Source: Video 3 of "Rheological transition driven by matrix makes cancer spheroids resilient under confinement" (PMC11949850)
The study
The authors grow ovarian cancer cells in suspension as spheroids, either "moruloids" (mulberry-like, without a lumen, harvested at 24-48 h) or "blastuloids" (with a lumen and an outer matrix coat, 7 days). They pass them through a narrow microfluidic channel that imitates tight spaces in the peritoneal cavity, to compare their mechanical behaviour.

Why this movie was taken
It shows a moruloid made from G1M2 cells, a line from a patient-derived xenograft, to test whether what is seen in the OVCAR-3 line also applies here. The frames are grey-scale high-speed camera images; no fluorescent marker is described. There is a single panel, with a PDMS channel that has a narrow straight part between two wider, tapering parts. Fluid is withdrawn by a pump at 1,000 µl/h; the direction of flow in the image is not stated. Recording was at 1,000 frames per second, but the real interval between frames of this file is not stated. The methods give 1 pixel as 1 µm, which may not hold if this file was rescaled. No clock or scale bar is visible.

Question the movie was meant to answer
What happens to the shape and the cells of a G1M2 moruloid as it passes through the narrow channel?

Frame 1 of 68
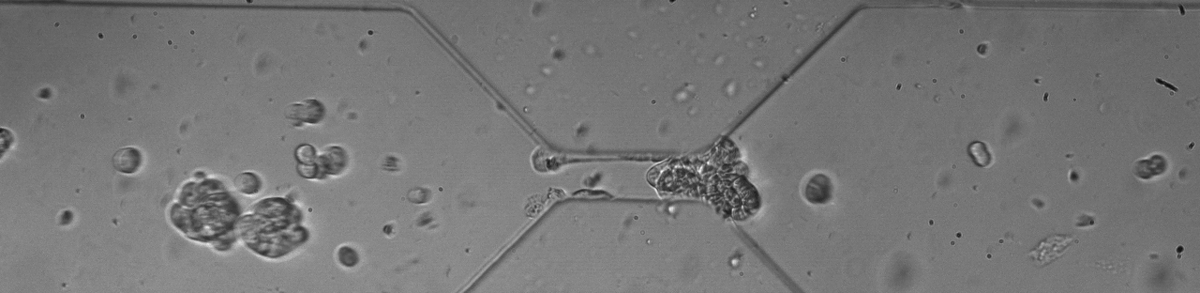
G1M2 ovarian cancer cells, derived from a patient xenograft, have clustered in suspension into moruloids, solid groups without the lumen or matrix coat of blastuloids. Carcinoma clusters of this kind are generally held together by cadherin-based junctions coupled to cortical actomyosin. Neither is labelled here, so their role in these cells is an inference. The pump draws fluid through a throat narrower than the cluster, which tests whether the cells deform, exchange neighbours or detach, and whether the cluster then rounds up again.

Two assemblies are present. In the wide chamber, a bilobed moruloid lies free: cells bulge individually from its surface, as expected when cortical tension keeps each cell rounded against modest adhesion, and only a narrow contact joins its lobes. They may be two clusters that met and have not coalesced, or may merely touch in projection. At the opposite end of the throat, a second cluster is already confined, with one part narrowed between the walls and the rest spread across the mouth. One frame cannot say whether it is entering, leaving or lodged. Single cells and small groups nearby show that not all cells are incorporated, and material at the throat's other corners is probably cells or remnants caught there earlier.

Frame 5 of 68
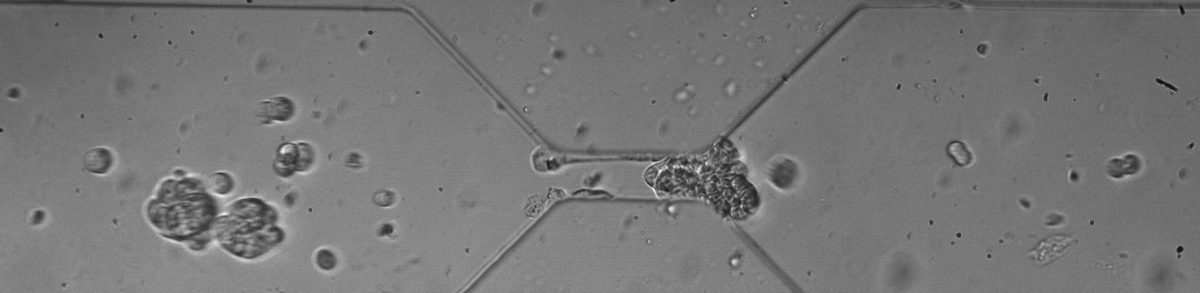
The moruloid in the throat is resisting the flow, and the loose cells now show which way it is being pushed. Cells in both chambers drift the same way, from the clogged mouth's side toward the bilobed moruloid's side. The confined cluster is therefore entering: its narrowed part is the leading end, and the bulk still spans the entrance. Its tip already creeps forward, but by less than a tenth of a cell diameter while free cells travel about a full diameter, so fluid must be slipping past the plug. Wall friction, adhesion and the slow yielding of cell-cell contacts could all resist entry; these frames cannot separate them. A single cell nearing the rear loses focus, probably shifting in depth.

The bilobed moruloid is downstream and probably came through earlier, though that passage was not seen. Its lobes move together without separating, which fits real attachment but could also reflect shared flow. Beside it a darker pair of cells closes on a bright-edged pair from behind, moving about a third faster, so these are probably two pairs riding at different depths rather than one adhering group.

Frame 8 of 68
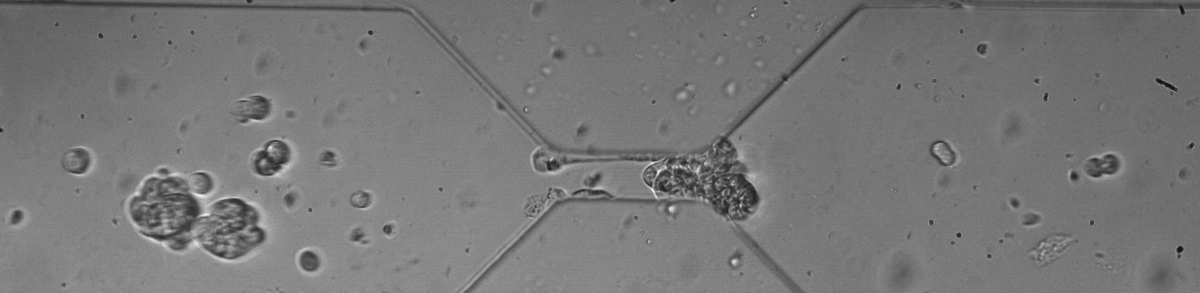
The confined moruloid is jammed but not locked: its leading tip edges forward by roughly a twentieth of a cell diameter, and the overhanging rear lobe begins to slide in along the slanted wall of the mouth. The leading cells keep their arrangement and no cell detaches. The push from the flow is therefore just enough to make the cluster creep against wall friction and its own resistance to deformation, at under a tenth of the free cells' pace.

The single cell that was approaching from behind reaches the plug, blurs further and is almost gone by the end. It has probably left the focal plane and been drawn into fluid passing above or below the moruloid, which would support a leak around it. The cell has not been seen emerging in the throat, so bypass remains a guess.

Downstream, the bilobed moruloid keeps both its narrow waist and its bulging surface cells as it drifts, with no sign of coalescence. The darker pair now passes behind the bright-edged pair in projection; overtaking like this needs no contact between them.

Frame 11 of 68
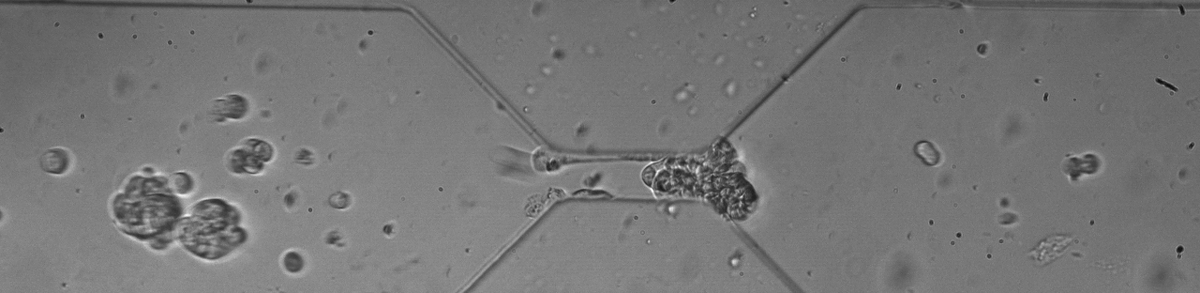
The jammed moruloid is leaking: fluid passes it fast enough to carry something the size of a cell through the throat while the cluster itself only creeps. A faint, motion-streaked object appears in the throat ahead of the leading tip, then near the exit, and finally just beyond the exit corner. It is probably the cell that faded at the plug's rear, which would strengthen the earlier bypass guess. A fragment, or separate objects, could look the same because the path past the cluster is not resolved.

The moruloid's tip advances only about a twentieth of a cell diameter, and its leading cells keep their places. Part of the driving flow is therefore being spent through gaps around it, probably above or below, rather than on squeezing it forward.

Downstream, the bilobed moruloid keeps its waist, and a rounded cell at its edge drifts with it, either loosely attached or carried alongside. The dark and bright-edged pairs lie on top of one another as the faster pair overtakes, so their closeness says nothing about adhesion.

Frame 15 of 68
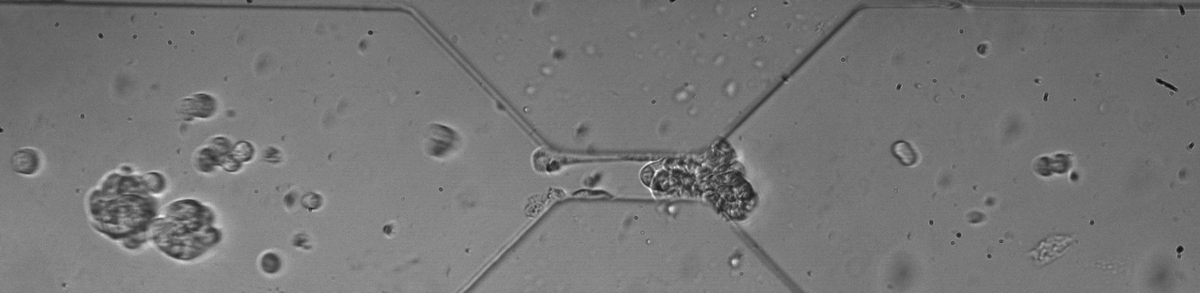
The jammed moruloid keeps creeping at the same slow pace, while the object that slipped past it now enters the downstream chamber. That object slows as the channel widens and the same flow spreads over a larger cross-section. Its streaking shortens into a compact, blurred body slightly larger than the nearby single cells, favouring an intact cell or small group over a fragment. Its identity with the cell lost at the plug's rear is still probable, not proven.

The plug's overhanging lobe slides inward along the mouth slightly faster than the tip advances, so the rear is being gathered toward the throat's axis. The net force is enough to deform the cluster slowly but not to push it through. Wall friction and cell-cell cohesion remain equally plausible brakes.

Downstream, the darker pair comes out ahead of the bright-edged pair it was overlapping, each pair still joined. The bilobed moruloid keeps its waist while the line joining its lobes turns slowly, and the rounded cell at its edge overlaps the lobe more as the assembly rolls; that favours attachment, but overlap in projection is possible.

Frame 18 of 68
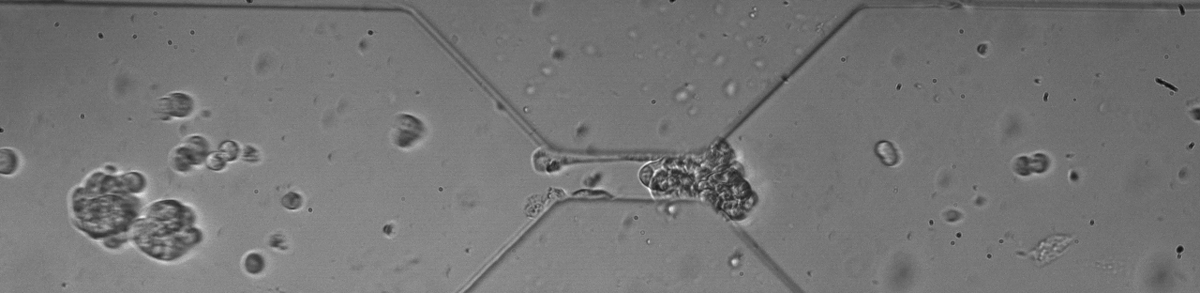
The confined moruloid is still creeping far more slowly than the free cells, which keep moving steadily downstream on both sides. Flow therefore continues through gaps around the plug. Because the pump withdraws at a set rate, this leak probably limits the pressure that builds across the cluster, leaving only a small excess over wall friction and cell-cell cohesion. The leading cells keep their pattern, but the overhanging rear lobe is changing: it slides toward the axis and a single cell begins to bulge from its trailing edge. If the frames are about a millisecond apart, as the recording rate would allow, this stretch would be too brief for active actomyosin or junction remodelling, so the yielding would be passive.

The bypassed object drifts outward into the widening chamber and sharpens into an uneven, lobed body, which now favours a small group or a deformed cell over a smooth single cell. The bilobed moruloid keeps its waist, and its rounded edge cell holds position on the lobe, strengthening the case for attachment. The darker pair draws clear of the bright-edged pair, and neither compacts.

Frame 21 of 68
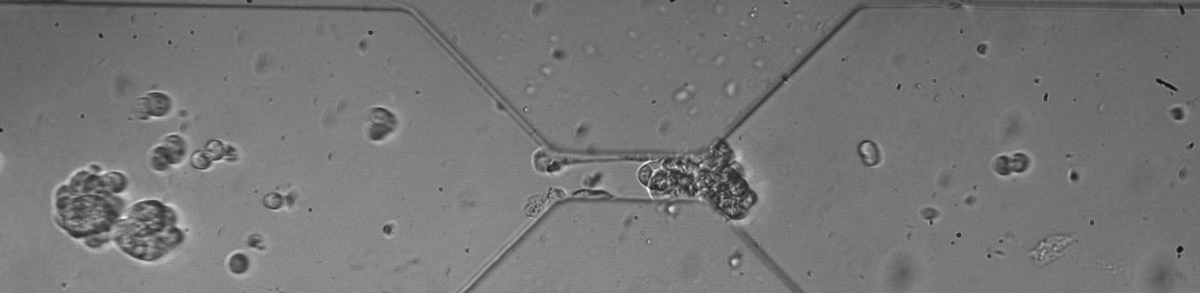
The plug still creeps, and the leak past it continues to spare it from being squeezed through quickly. Since the start its tip has moved only about a third of a cell diameter, but its parts have not moved equally: the lower overhanging lobe has slid along the mouth about twice as far as the lobe on the opposite corner. Neighbouring parts of the moruloid are therefore shearing past each other slowly, while the leading cells keep their order.

Downstream, the darker pair pulls steadily ahead of the two sharper, brighter-edged cells and a gap of clear fluid widens. The two pairs probably lie at different depths, since flow in a channel is faster mid-height than near a wall. Each pair itself stays together.

Against that spread of speeds, the bilobed moruloid's lobes travel equal distances and keep their waist and edge cell, which makes real attachment more likely than shared flow. A nearby cell reveals a second small body trailing it, either a rolling doublet or debris it had been covering. The bypassed object stays notched, favouring a small group of cells.

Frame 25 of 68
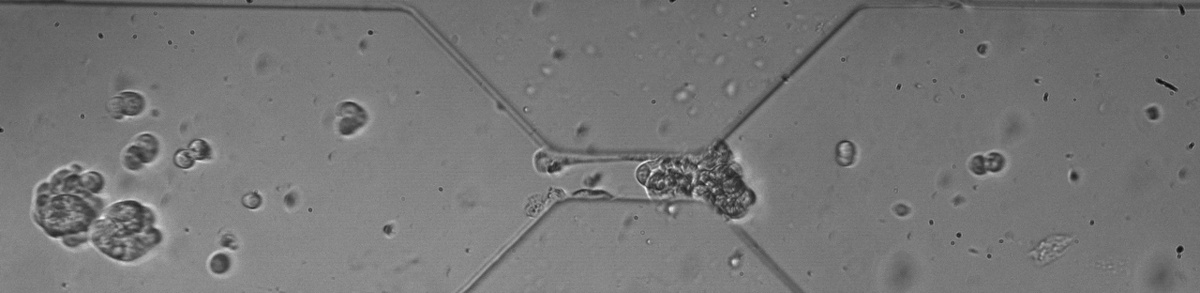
The plug keeps creeping, its tip moving about a tenth of a cell diameter here and its lower rear lobe somewhat farther as it is gathered toward the axis. Free cells downstream begin to slow slightly, which would fit the leak narrowing as the overhanging cells are drawn into the mouth; a change in the pump's pull cannot be excluded. The leading cells keep their places.

In the downstream chamber, the gap between the leading pair and the two bright-edged cells widens, since the leading pair travels clearly farther. That steady difference favours two groups riding at different depths in sheared flow. The bright-edged cells keep touching, but a small body behind them catches up and passes behind the rear cell in projection, so it was probably never attached. The body I called a possible doublet partner of a nearby single cell stays put as that cell moves away, so it is instead probably stuck to a wall.

The bilobed moruloid travels as one unit while slowly rotating, retaining its waist and bulging surface cells. Rotation of both lobes together further supports attachment, without measurable rounding or coalescence.

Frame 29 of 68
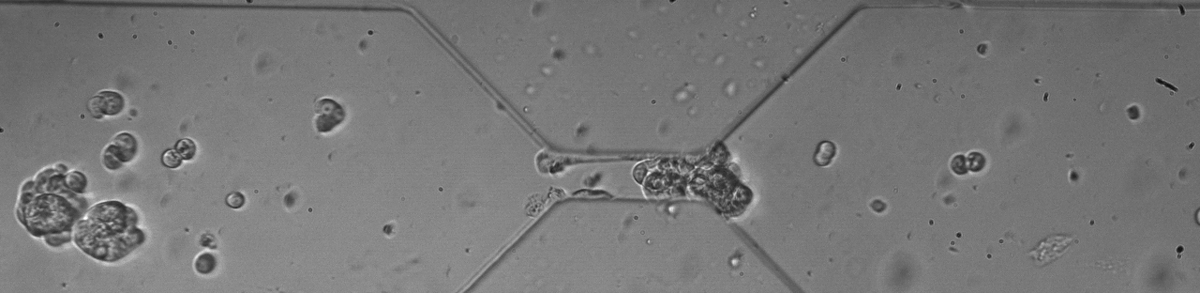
The confined moruloid is yielding faster and sealing the mouth better. Its tip moves at about twice its earlier pace, with the rear following by a similar amount, so the whole body slides and its length hardly changes. Meanwhile free cells in both chambers lose about a third of their speed, as expected if the overhanging lobes, now converging on the axis, are closing the gaps through which fluid leaked. With a fixed-rate pump, suction on the plug would then rise and drive it harder, although the pressure is not measured. A cell held at the throat's exit corner swings back slightly upstream, as if its wall attachment recoils when the jet past it weakens.

The leading cells keep their order and no cell detaches, but the two rear lobes move unequally, so contacts between them are shearing.

Upstream, one doublet tilts as it approaches but its cells stay joined. Downstream, the bypassed object turns to show a deeper cleft, which still fits a small group or a deformed cell. The bilobed moruloid travels as one unit with its waist and surface bulges intact.

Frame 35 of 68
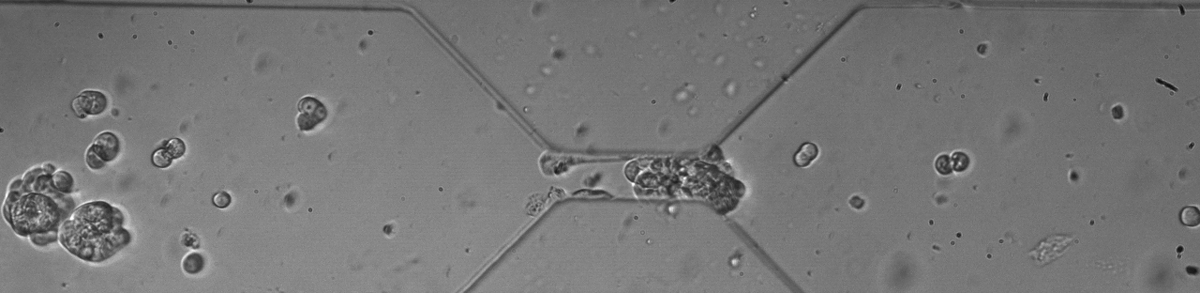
The moruloid is yielding steadily: its leading tip creeps deeper into the throat at a growing pace, and its rear follows by a similar amount. It is probably slipping along the walls while the cells still outside the mouth deform and are drawn inward. The lower lobe pulls onto the axis, but cells pressed against the opposite corner lag, showing uneven movement and some shear between neighbours. No cell detaches, and neighbour exchange cannot be resolved.

Free cells in both chambers slow by about half again, to roughly a quarter of their starting pace, so by the end the plug moves about as far per frame as they do. Fluid should run several times faster in the narrow throat than in the wide chambers, so leakage past it continues, but much less of it: the cluster is becoming a better seal, and suction behind its leading side is probably building. The tethered cell at the exit corner keeps recoiling upstream, which fits a weakening jet.

Downstream, the bypassed object turns and shows a rounded cell-like outline inside it, favouring a small group. The bilobed moruloid keeps its waist and surface cells as it reaches the edge of view.

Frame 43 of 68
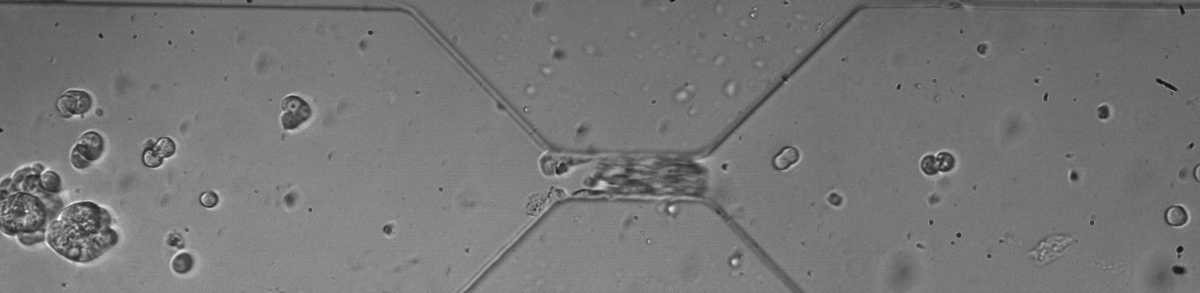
The moruloid gives way: its creep accelerates over several frames until it is drawn wholly into the throat. The release comes as the rear bulge narrows past the entrance, so that overhanging mass was probably the main obstacle. Free cells reach their slowest pace, about a fifth of their starting speed, just before this, so the plug was sealing the throat best as it let go; rising suction is a likely driver, though unmeasured. As the plug slides, free cells quicken only modestly, so a rise in pump flow is unlikely; the cluster now outpaces them several-fold and probably carries most of the flow itself.

The cells fit the throat by packing across its full width, and the overhanging rear becomes blunt, with little clear change in overall length. The outline covers less area than before, so cells probably also spread into the channel's depth. The rounded corner cell that lagged goes in with the rest, so it was attached to the cluster rather than fixed to the wall. The leading cell stays in front until blur hides it. The streaks are largely motion blur, so cell stretching and neighbour exchange cannot be judged. A speck smaller than a cell stays fixed at the mouth, probably stuck there, but no whole cell visibly detaches.

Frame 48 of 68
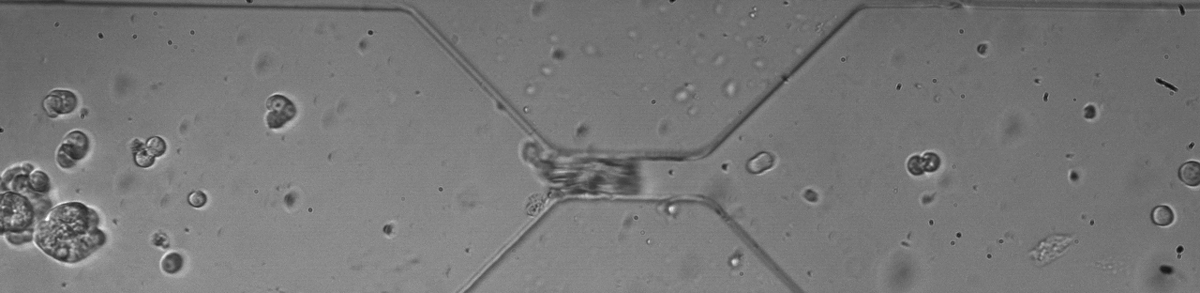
The freed moruloid now slides through the throat as a full-width plug and its front reaches the exit, so little appears to hold it once it is inside. Its rear advances by similar steps, about five times as far per frame as cells in the wide chambers. If depth is uniform, fluid should speed up even more in a throat this narrow, so wall friction and some leakage probably persist.

The rear stays blunt and spans the throat without a trailing tail. No whole cell is left behind, and a subcellular speck uncovered behind it is stationary, so it is probably stuck to the channel. Cohesion therefore seems to hold, although blur still hides neighbour exchange. A separate bright-edged doublet follows upstream and nears the open mouth, with clear fluid between it and the plug.

At the exit, the front meets the cells caught on one corner, and this material shifts outward into the chamber; material on the opposite corner stays put. The emerging edge may therefore include those trapped cells, so it is not yet evidence of shape recovery.

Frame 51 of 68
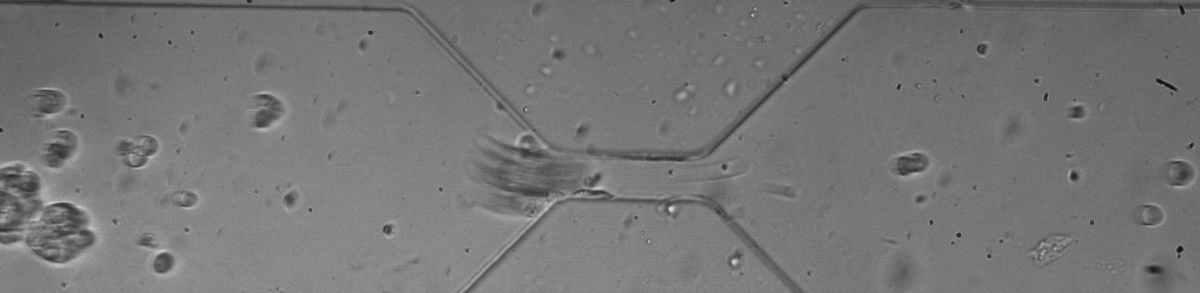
The moruloid now leaves the throat, and its release lets the whole flow surge. Its rounded front emerges between the trapped corner cells, then broadens beyond the throat's width as its rear clears most of the passage. Free cells far up- and downstream lengthen their steps together and smear in the last frame. With plug friction falling, pressure stored in the compliant tubing or PDMS is probably discharging, although a pump fluctuation cannot be excluded.

The broadening fits cells relaxing sideways once the walls stop squeezing them. The fanned streaks largely trace motion in diverging flow, however, so neither rounding up nor loosening of contacts can be judged.

Both corner cells stay anchored while the cluster passes, so the emerging edge is the moruloid itself, settling my earlier doubt. The dark body and thin lens uncovered along the wall were already there in the first frame, so the cluster slid over them without dislodging them and they are not residue from it. Behind it, the bright-edged doublet is caught by the surge and stretches into a pair of streaks reaching into the throat, with a smaller cell following.

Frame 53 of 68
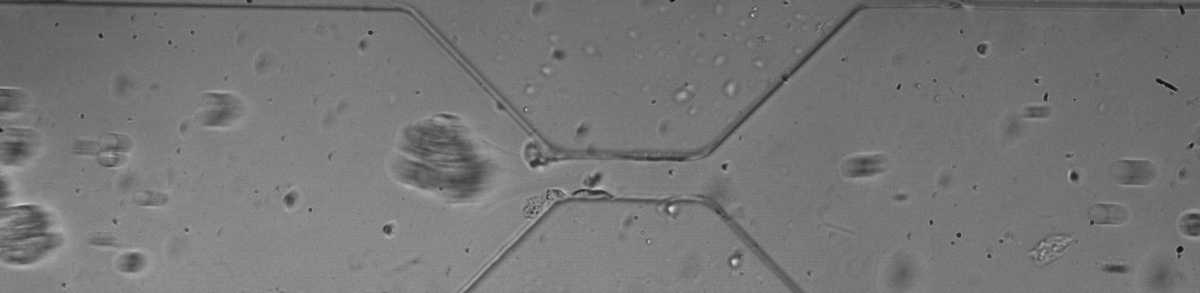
The moruloid has come free of the throat and is already compact again, so its cells stayed together and much of the squeeze was recoverable. Across these steps it becomes shorter and broader, reaching about twice the throat's width and nearly as wide as it is long. Motion blur shrinks as the cluster slows in the widening chamber and explains part of the shortening, but not the broadening. Recovery this quick, probably within milliseconds if these frames keep the recording rate, favours passive elastic recoil of cortices and stretched contacts over active actomyosin contraction. Diverging flow may help spread it.

A surface cell still bulges from one flank and moves with the cluster. The trapped corner cells remain behind; one shifts back toward the throat as the cluster passes. Thin lines between the exit and the moruloid's rear are probably not tethers but the smeared outlines of the free doublet and small cell that entered the throat just behind it and now shoot through.

Free cells in both chambers take long, smeared steps, downstream about three times their pace while the plug was first jammed, so the surge persists now that the throat is unblocked, consistent with stored pressure discharging. Neighbour exchange is still unresolved.

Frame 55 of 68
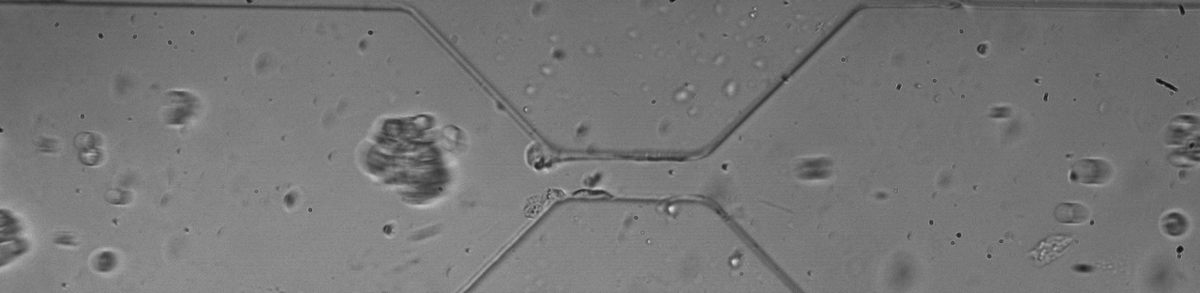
The freed moruloid has largely finished its fast recovery, and cells again bulge individually from its surface. Its length and width barely change now, while clefts appear at its leading side and along one flank as it slows. Less motion blur sharpens this contour, so the bulges may have survived passage rather than re-formed, but either way the cells keep distinct, tensed surfaces instead of being smoothed together.

A pale two-cell body comes out of the streaks beside the cluster's rear. It is almost certainly the bright-edged doublet that was swept into the throat behind the plug: it appears where and when that doublet should emerge. It has caught up in the wake, so its closeness is not evidence that the moruloid shed it. The line noted at the exit has vanished, as expected if it was the doublet's smear. A separate faint object leaves the throat and moves faster alongside, and is probably the small cell that entered just after the doublet.

Free cells in both chambers take shorter steps, so the surge is subsiding, as expected if stored pressure has mostly discharged.

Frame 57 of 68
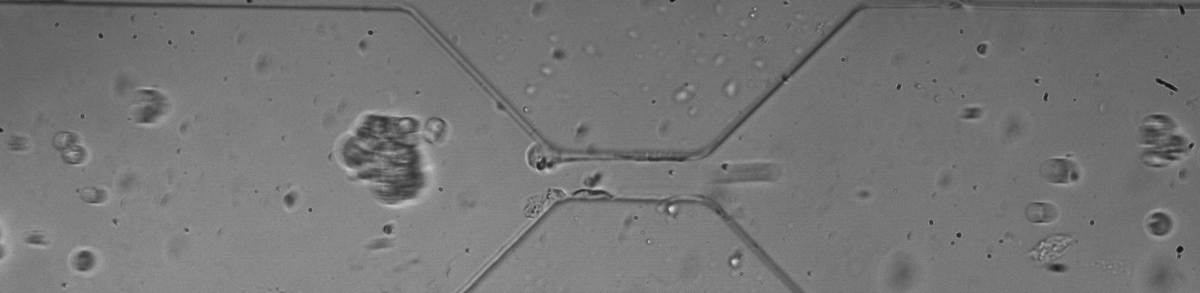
The freed moruloid keeps its overall length and width, but its parts still travel unequally. Cells along its outer flank, toward the chamber wall, fall behind the larger mass nearer the throat's axis, and the cleft between them stays open. Faster flow near the axis is probably rolling or gently shearing the cluster; one plane cannot separate these. The bulging cells and large lobe remain recognisable, so no neighbour exchange or detachment is seen.

The pale trailing doublet sharpens into two touching cells with bright edges, like the pair seen upstream before the release. It lies close to the rear bulge and drifts outward around it, but already advances a little less than the cluster. Following in the wake explains this without any contact. The faint object alongside goes about twice as far as the cluster, so it is not attached.

Free cells take nearly even steps, roughly twice those taken while the plug was first jammed, so the surge has largely settled and the plug had been holding back a good share of the flow. Upstream, a small two-lobed cell group accelerates and streaks into the throat's mouth unhindered, as expected once the plug is gone. Another multicellular cluster follows farther back.

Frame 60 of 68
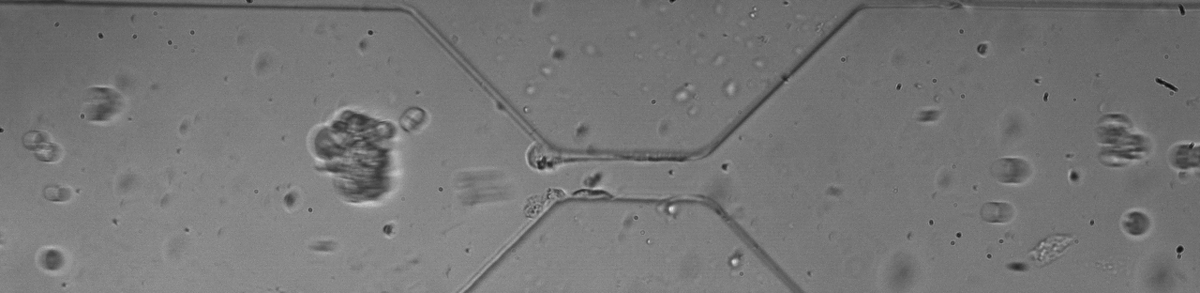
The freed moruloid is now mainly rolling as it drifts. Its mass nearer the throat's axis travels farther than its outer flank, while the bulging cell at the rear swings toward the axis and the outer leading edge turns toward the wall. This coordinated turn favours rotation over the internal shear I also considered, although some shear may remain. The clefts and lobes stay recognisable, with no further rounding or visible neighbour exchange.

The pale doublet keeps a flat, sharp boundary between its cells, as expected of a cohesive or dividing pair. It stays close behind the rear bulge but turns outward, against the cluster's rotation, and covers less distance. That fits a free pair that came through behind the moruloid and is being left in its wake.

The small group that reached the mouth crosses the throat within about two frames and emerges as the broad, striped streak downstream. It clears the throat without jamming, so size relative to the throat matters. Dark material along the wall stays put, consistent with firm attachment.

